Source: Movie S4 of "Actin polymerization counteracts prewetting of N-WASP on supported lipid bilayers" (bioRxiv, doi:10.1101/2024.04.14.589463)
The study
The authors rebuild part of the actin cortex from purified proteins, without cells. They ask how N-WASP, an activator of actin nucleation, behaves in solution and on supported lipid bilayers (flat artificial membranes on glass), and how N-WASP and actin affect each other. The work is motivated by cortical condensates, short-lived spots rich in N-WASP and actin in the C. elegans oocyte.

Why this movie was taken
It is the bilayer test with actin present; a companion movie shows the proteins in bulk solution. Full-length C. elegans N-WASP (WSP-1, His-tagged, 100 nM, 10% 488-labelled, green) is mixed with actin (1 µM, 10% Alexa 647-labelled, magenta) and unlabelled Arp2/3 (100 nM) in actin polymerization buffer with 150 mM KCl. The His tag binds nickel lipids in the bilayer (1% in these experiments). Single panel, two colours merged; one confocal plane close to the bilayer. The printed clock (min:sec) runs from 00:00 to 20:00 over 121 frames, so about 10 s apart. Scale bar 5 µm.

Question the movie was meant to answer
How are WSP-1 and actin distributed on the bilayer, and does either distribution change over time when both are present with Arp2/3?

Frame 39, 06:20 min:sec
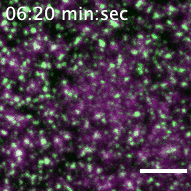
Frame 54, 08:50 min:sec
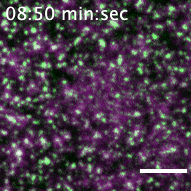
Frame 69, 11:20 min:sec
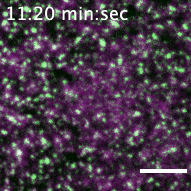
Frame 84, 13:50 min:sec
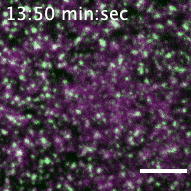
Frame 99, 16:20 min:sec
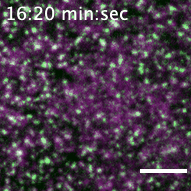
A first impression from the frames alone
A pair of compact WSP-1 patches reorganises into a lasting hollow ring or horseshoe. Seen: early frames show two compact WSP-1 patches side by side. From about 05:40 the lower one spreads into an arc, and by about 09:00 WSP-1 outlines a ring or C shape with a WSP-1-poor centre. It is very roughly 1.5 µm across, with the upper patch forming its top, and it is still there at 20:00. The notes describe patches as losing material in place and do not mention this shape change. Inference: WSP-1 may be lost or displaced from the patch centre and kept or recaptured at the rim. The centre could be a bilayer defect or bleb, or a place where filaments exclude WSP-1. A chance arrangement of small puncta around a fading patch could look the same.

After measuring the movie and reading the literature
Apparent WSP-1 ring is spots already in place
A horseshoe of WSP-1 spots that seems to form from two compact patches surrounds a gap that was already empty in the first frames, and its parts stay where they were within the first minute or so, so no patch hollowed out.

The claim was that actin turns compact WSP-1 condensates into a lasting hollow ring, with WSP-1 cleared from inside and kept at the edge. What could not be tested comes first: there is no lipid label, z-stack or raw intensity, so a membrane defect and absolute WSP-1 loss stay open. This is one site in one movie.

A C-shaped group of WSP-1 spots, about 1.06 µm across, is present late. But the gap it encloses was dark before actin arrived: 30 in frames 1-3 and 36 in 107-121, while rim minus centre goes from 90 to 81. The upper and right spots stay within about 1 px when peaks are found freely. The lower patch is a single near-saturated peak in frames 1-3 and two stable peaks from frames 7-10, well before 05:40; it may truly split or simply leave saturation. It does not spread. A search for filled centres that become rings finds 0 pixels in this movie and does find a synthetic one at this site.

The measurement against this reading is a rise of about 10 grey levels in the open bottom of the C around frames 35-54, about equal to the rise in green background. It leaves room for a slight local redistribution, at about 5%.

Chance can supply such rings. Late in the movie 2 sites reach 0.9 of this site's score, against 2.0-2.3 with relocated spots, and 57-73% of random fields hold a ring as good. Weaker rings exceed that null, 18 against about 7, but equally at the start (20), so they are not made during the movie. Movies S2 and S6, without actin, contain similar static groups and no filled-to-ring event; S5 row 1 gave 4 uninspected pixels. S7, with actin, has 14-18 candidates, fewer than the 91-127 from displaced images.

Fig. S15a appears by eye to show this same field, with arrows at other condensates and no ring noted; its legend names Movie S7 and a different protein mixture, so the composition is uncertain. The paper reports smaller and disassembling condensates. Actin-driven reshaping of N-WASP clusters is already published (PMC4238058; PMC9361016).

I conclude that this is a chance arrangement of immobile condensates around an existing gap (about 90%). Nothing new remains at this site.

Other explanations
Mutually exclusive, summing to about 10%.
1. Small actin-linked reshaping: the lower patch splits in the first minute and a little WSP-1 later joins the bottom of the C; about 5%. For: one peak becomes two by frames 7-10; bottom +10; human N-WASP follows filaments in Fig. 3f and S5. Against: early saturation; background rises by the same amount; timing is not 05:40.
2. WSP-1 lost from a patch centre and kept at the rim: about 1%. Against: no patch occupied the centre.
3. Bilayer defect or bleb: about 2%, untestable without a lipid label. Against: actin is not absent from the gap, 87 against field median 72 at frames 11-16 and 61 against 73 at 107-121.
4. Filaments exclude WSP-1 from the centre: about 2%. For: actin over the gap falls relative to its rim (+22 to +36), but the change is only at the 85th field percentile. Against: the gap precedes actin.

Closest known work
PMC4238058 (opened by keyword) is nearest: Arp2/3 actin reshapes nephrin/Nck/N-WASP clusters on bilayers into stars, then short lines. Same kind of system; differs in real reorganisation and large clusters. PMC9361016 (opened by keyword): clusters take the shape of growing actin. PMC11648614 (opened by keyword): published version of the source; size limit and disassembly. PMC10203268 (abstract only): hollow condensates on membranes, different material. Left as new here: nothing.

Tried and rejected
Hollowing. Spreading of the lower patch. Excess of strong rings over chance (weaker rings do exceed the null, early as much as late; a first null, a check, agreed: 20 against 0-14 early, 3 against 0-6 late). Actin-only rings: static ones occur without actin. Actin hollow: unexceptional. S7 candidates: fewer than a displaced image gives. One null run gave no output and was rerun.

